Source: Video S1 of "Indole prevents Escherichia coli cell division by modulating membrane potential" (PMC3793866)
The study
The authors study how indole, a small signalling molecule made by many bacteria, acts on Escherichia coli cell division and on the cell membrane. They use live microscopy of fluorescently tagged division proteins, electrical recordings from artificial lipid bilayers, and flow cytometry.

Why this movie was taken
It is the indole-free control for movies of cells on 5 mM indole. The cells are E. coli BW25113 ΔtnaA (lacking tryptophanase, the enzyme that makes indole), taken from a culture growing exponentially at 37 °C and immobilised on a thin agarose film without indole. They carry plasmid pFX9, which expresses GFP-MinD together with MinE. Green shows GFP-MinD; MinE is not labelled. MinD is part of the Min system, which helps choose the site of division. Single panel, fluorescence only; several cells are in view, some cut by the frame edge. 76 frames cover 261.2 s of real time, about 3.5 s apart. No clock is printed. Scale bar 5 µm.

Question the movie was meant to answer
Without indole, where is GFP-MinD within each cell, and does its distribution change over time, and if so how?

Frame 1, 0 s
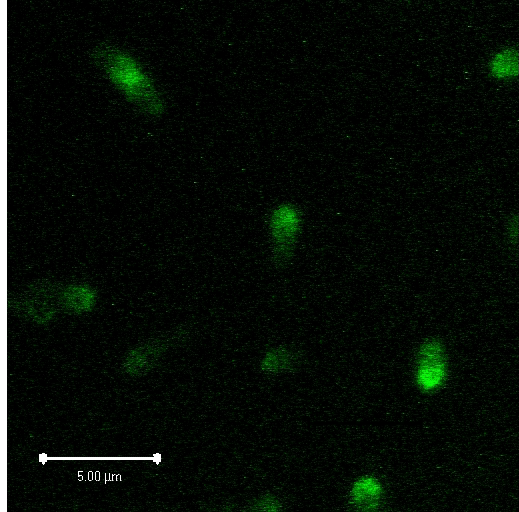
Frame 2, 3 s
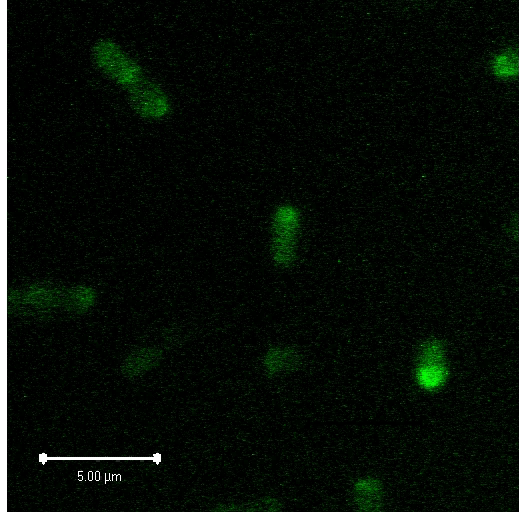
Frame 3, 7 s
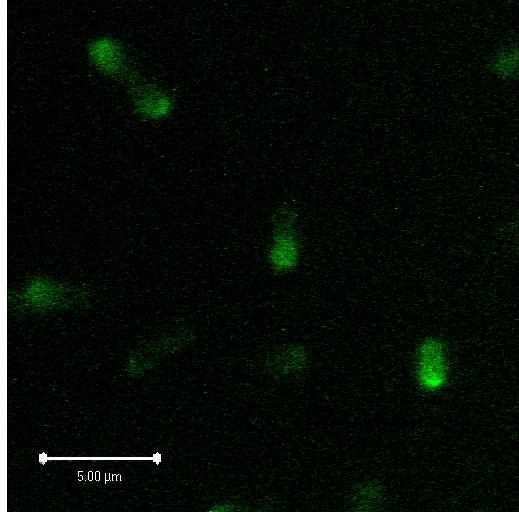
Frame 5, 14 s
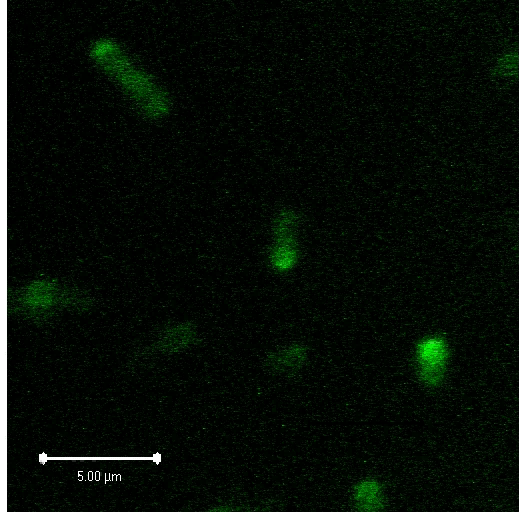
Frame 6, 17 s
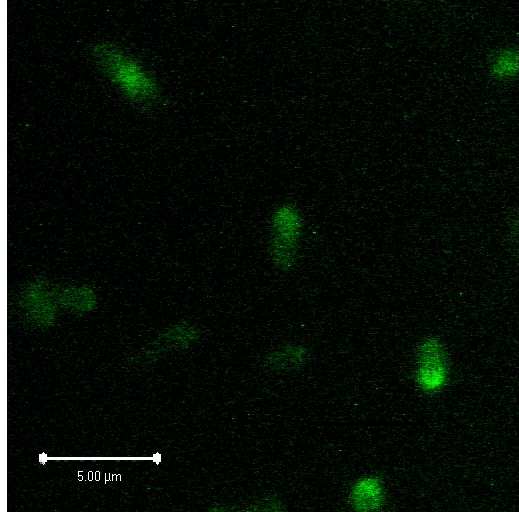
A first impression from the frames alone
The two halves of one long cell keep slightly different Min periods, so their phase lead grows slowly. Seen: MinD alternates between midcell and the two poles. The half facing the central cell leads by about 1-3 s early, 4-5 s near 153 s and about 6 s by the end. Each half keeps a nearly constant share of the signal while cycling. Established: a shared cytoplasm would normally let MinD exchange and pull the halves into one pattern, and doubled oscillations appear around septum closure. Inference: the halves exchange little MinD, either because a septum is closed or nearly closed, or because they are already two daughters. The unusual part is a directional drift instead of a locked phase, which gives a functional readout of compartmentalisation without a septum label.

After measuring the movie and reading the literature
Two halves of a dividing bacterium drift apart
In one constricted E. coli object (1 of 1 doubled objects found), each half runs its own MinD oscillation and one half's lead grows from about 2.5 to 6.5 seconds over four minutes, as expected if a septum has closed or almost closed, though no septum label was present.

What cannot be settled comes first. This is one doubled object; no septum, membrane or exchange measurement exists; and the fit intended to separate two explanations of the slide came out even.

What is seen is solid for that object. MinD alternates between the two outer poles and the middle, where two adjacent zones about 9 px apart fill and empty at increasingly different times. The object is narrowed there. The half facing the central cell leads by 2.5±0.3 s at first and 6.5±0.3 s in the last window. A steady slide of 0.074±0.008 cycles per 100 s is strongly preferred to a fixed lag, and outer and inner poles agree.

I correct one control. My first comparison of poles within a cell shared a normalisation that forces antiphase. On raw signals, seven within-compartment comparisons slide by 0.001-0.042; the object's halves, at 0.068-0.078, exceed all seven, but the dimmest cell by less than twofold. Among 20 pairs of separate oscillators, 16 slide faster than these halves and four slower. So the halves behave like separate oscillators with similar periods.

The near-constant share is weaker evidence than the first reader supposed. It still oscillates by 3-4%. Optical spill of 2-3% past the poles of isolated cells can account for this, but balanced exchange would be invisible.

The favoured explanation is a closed or almost closed septum between sisters with slightly different periods. In a simple model, a sealed barrier with slightly unequal MinE slides steadily; a moderate leak disrupts the doubled pattern or locks it in antiphase. That model is twofold too slow and is only a guide. Different intrinsic periods, as the original title claims, are not established: identical halves with a tiny leak fit equally well.

No repeat is available. The indole movies contain no oscillator among nine objects measured, and the other elongated objects here show single patterns.

The source paper's passages and Figs. 1 and 2 describe only pole-to-pole oscillation; Supplementary Fig. 3 was unavailable. Doubling at septum closure and continued patterns in daughters are known, as summarised by Walsh and colleagues, and cell-to-cell period variability is known. What remains is the measured slip in one object. It follows from known facts, and two key primary papers could not be opened. Bleaching one half with a membrane dye would decide whether the slip reports closure.

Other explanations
1. Residual leak pushing identical halves from near in-phase towards antiphase, with no period difference (about 20%). For: fits equally well (BIC -179.1 against -180.1); in the model a small leak (0.003-0.01 um/s) speeds the slide. Against: needs a narrow window of leak; Walsh et al.'s model instead settles into a symmetric second-order mode as the septum narrows.
2. Second-order pole-midcell-pole mode in one open cell (about 5%). For: Walsh et al. describe doubled patterns at incomplete closure. Against: I would expect a fixed phase (inference); the object is only about 4.1 um, constricted, against 4.7-5.5 um for that transition in fully labelled unconstricted cells. Partly labelled cells double earlier, and chromosomal min is presumably intact here, so length alone is not decisive.
3. Two fully separated cells still touching: part of the favoured explanation; cannot be told apart here.
4. Measurement artefact of focus, bleaching, normalisation, edge drift or scan delay (about 5%). For: the dim cell's false slope reaches 0.042. Against: old and new poles agree, raw signals repeat it, edges move only a few px, and scan delay is constant (inference).

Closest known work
Nearest opened: PMC4446092 (Walsh 2015). It summarises Juarez & Margolin's regular second-order oscillation around septum closure and Fischer-Friedrich's continued patterns in both daughters, and simulates symmetric doubling during constriction (share fluctuations 7.7% for MinD in the partially labelled model). Same: doubled pattern in a constricted cell with near-equal, near-constant shares. Left as new: only the measured slow growth of phase lag between halves in one object; its simulation could not fully close the septum.
PMC2749335 (opened): period error within a bacterium is much smaller than cell-to-cell variability; explains why separate cells slide; no sister halves in the passages read.
PMC11613459 (opened): periods before and after division along lineages with a 2 h gap; no relative phase in the passages read.
PMC4923923 (opened): mode persistence in open cells. PMC5645087 and PMC10369030 (opened): nothing on this in passages found.
Juarez & Margolin 2010 and Di Ventura & Sourjik 2011 were not opened (guessed ids failed); phase slip may already be shown there.

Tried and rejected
Locked phase (rejected by about 60 BIC units). Quadratic drift (no gain). My first within-cell control (withdrawn: shared normalisation forces antiphase; replaced). Period difference against leak (undecided). Share oscillation as transfer (not needed given blur, checks, but not excluded). Search for a second doubled object (none). Hilbert end value of 11.6 s ignored as a filter edge effect.

